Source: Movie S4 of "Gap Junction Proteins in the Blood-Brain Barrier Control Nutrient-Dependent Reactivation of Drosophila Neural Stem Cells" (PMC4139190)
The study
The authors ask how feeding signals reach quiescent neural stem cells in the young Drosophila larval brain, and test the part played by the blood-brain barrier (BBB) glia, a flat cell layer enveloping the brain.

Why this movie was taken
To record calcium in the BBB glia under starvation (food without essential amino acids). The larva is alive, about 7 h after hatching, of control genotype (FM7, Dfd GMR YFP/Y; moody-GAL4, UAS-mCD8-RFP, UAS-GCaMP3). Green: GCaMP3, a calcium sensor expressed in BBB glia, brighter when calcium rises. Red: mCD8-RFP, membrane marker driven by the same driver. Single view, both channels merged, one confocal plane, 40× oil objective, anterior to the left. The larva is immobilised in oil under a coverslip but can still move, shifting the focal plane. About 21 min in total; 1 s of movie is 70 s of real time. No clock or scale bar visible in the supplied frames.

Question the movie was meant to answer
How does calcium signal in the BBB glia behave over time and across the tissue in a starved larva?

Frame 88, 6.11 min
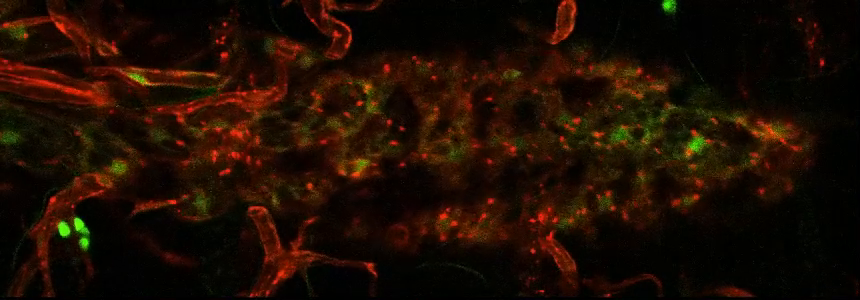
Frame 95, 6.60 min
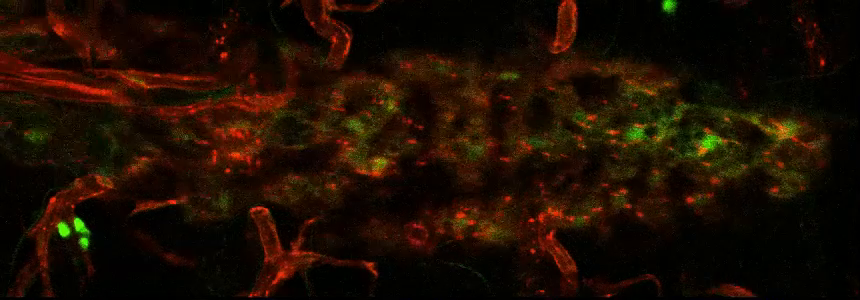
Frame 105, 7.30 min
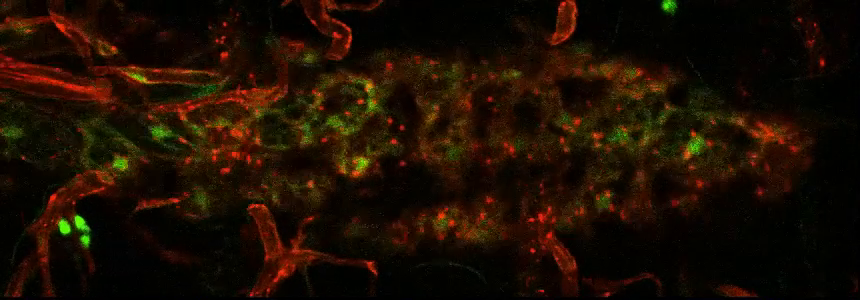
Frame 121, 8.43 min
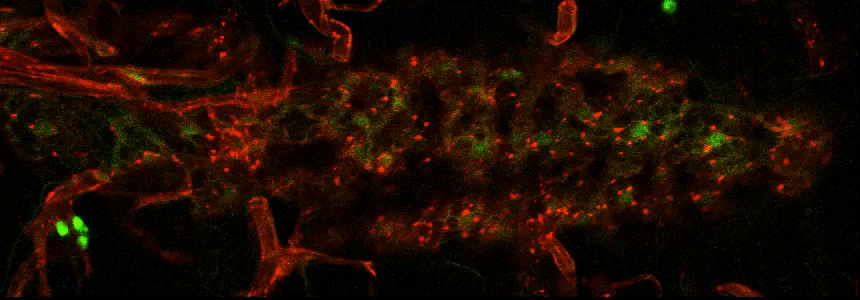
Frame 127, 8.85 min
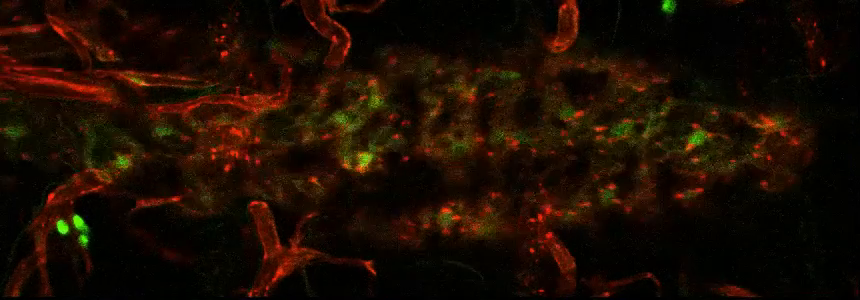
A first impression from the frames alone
Front-patch calcium rises after about 4 min cluster around cord movements. From about 4 min, front-patch brightenings fall within seconds of a cord slide or during a shifted position: 4.49, 7.05, 8.85, 10.11-10.18, 12.3-12.5, 13.77, 14.75 and 18.5 min. The mid-cord rise at 16.43 min does too. When the cord is mostly still, from about 16.9 to 18.4 min, the glia are also quiet. The notes treat slides mainly as a nuisance, and refocusing may explain several cases. Some rises outlast the slide with RFP level (7.05, 12.5 min), so a biological link is possible: motor-circuit activity that moves the larva could also excite the barrier glia, or stretch could open mechanosensitive channels in them. The early sheath and mid-cord transients (0.84, 2.11 min) have no recorded slide, so movement would not be the only trigger.

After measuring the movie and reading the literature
Barrier glia calcium rises around larval body movements
In one starved fly larva, all 10 later calcium rises in the glial sheath over the front half of the nerve cord peaked during or within about 17 seconds after one of its 14 nerve cord shifts, but whether movement, nerve activity or partly refocusing causes this is untested.

The glia that wrap the young fly brain pulse with calcium together in fed larvae and lose this coordination under starvation. The question is whether, in this starved larva, the remaining pulses in the front of the nerve cord go with cord movements.

What would settle the cause cannot be run on these files: volumetric imaging with a calcium-insensitive cytosolic marker, motor-neuron silencing, passive stretch, or a second starved larva. So the claim is about timing in one animal.

The timing is there. The cord slides backward 14 times after 4 min. Of 10 later front ratio peaks, 10 fall during a slide or within about 17 s of its end, where 5.2 are expected (p=0.004). With the cord back in place, the front ratio is higher than before the slide for 10 of 14 slides, a mean rise reached by none of 285 time shifts. The effect stops halfway along the cord.

Several measurements go against it. The per-slide test is short of significance (p=0.068). Without detrending, only 5 of 14 slides are followed by a rise above 10%; two are followed by falls above 20%, and the last four by none, when green had faded about three-fold. A longer comparison window gives p=0.10. Red texture is not fully restored after slides, so the focal plane differs somewhat.

Refocusing alone is still unlikely, in my judgement: the biggest rise builds while the cord is held at constant displacement (frames 97-101), and among strongly shifted frames ratio and displacement are unrelated.

The other movies give mixed support. In the just-hatched larva 3 of 4 testable movement jumps precede a calcium pulse by about 0.4 min, but 10 of its 13 rear pulses have no such jump. The inx1 mutant is inconsistent. In the fed larva the cord does not move, yet the glia pulse together. Movement is therefore not needed for pulses.

The front ratio is low at slide onset and peaks near slide end, which fits glia following movement; neural drive, neuromodulators and stretch are all untested.

The paper plots these transients (Fig 6C; Fig S6C-D') but treats movement only as focal loss. The nearest opened paper reports spinal astrocyte calcium rising with locomotor output in mouse. What is left as new is this timing relation in barrier glia: a modest new case of a known kind.

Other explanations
1. Refocusing or tilt as the whole explanation, about 25%. For: RFP dips and texture changes at slides; texture not restored; front ratio rises while rear ratio falls (onset-minus-end p=0.04 rear, 0.02 tip); the lower-mid patch shows a similar ratio change with about 16% more RFP in slides. Against: held-position rise, no relation to displacement when strongly shifted, post-slide mean RFP nearly unchanged.
2. Chance alignment of two slow rhythms, about 20%. For: slides about every 1-1.5 min, 14 slides, one larva, windows chosen after seeing the data, Wilcoxon 0.068. Against: shift and interval-shuffle p of 0.002-0.004.
3. Within a real link: neural drive, stretch or shared signal. The average front ratio is low at slide onset and peaks near slide end, which fits glia following movement but does not separate these. Untested.

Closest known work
Nearest: PMC7057799 (opened, passages): mouse spinal astrocyte calcium transients become more frequent during locomotor-related output. Same: glial calcium tied to motor output. Differs: isolated mouse cord, astrocytes, fictive locomotion with neuronal activity shown to be needed.
PMC4139190 (source, opened, passages): same movie and transients; movement treated as a nuisance.
PMC7721441 (opened, passages): fly astrocytes; cites octopamine/tyramine whole-cell calcium and touch-induced startle (Ma et al. 2016, not opened).
PMC5348542 (opened, passages): forced calcium influx in fly astrocytes causes paralysis.
Left as new: a timing relation between cord movement and barrier-glia calcium, one starved larva plus 3 of 4 jumps in one just-hatched larva. Searches cover titles and abstracts of open papers only.

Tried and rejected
No duplicate frames; saturation negligible. Single-reference anterior tracking jumped between matches and was replaced by local tracking on a rolling still-frame reference. Anterior-most ROI (front2) not tracked; unused although its numbers agreed (p=0.01). Lower-mid ROI (0 of 285 shifts) rejected because RFP changes with it; the mid ROI gave p=0.02. Lower-rear ratio is low during slides (no shift lower), not interpreted. Block-reference displacement in other movies made sawtooth steps, replaced by frame-to-frame displacement. A check returned nothing and was rerun as a check. 'Quiet when still' rejected as evidence because the signal had faded.

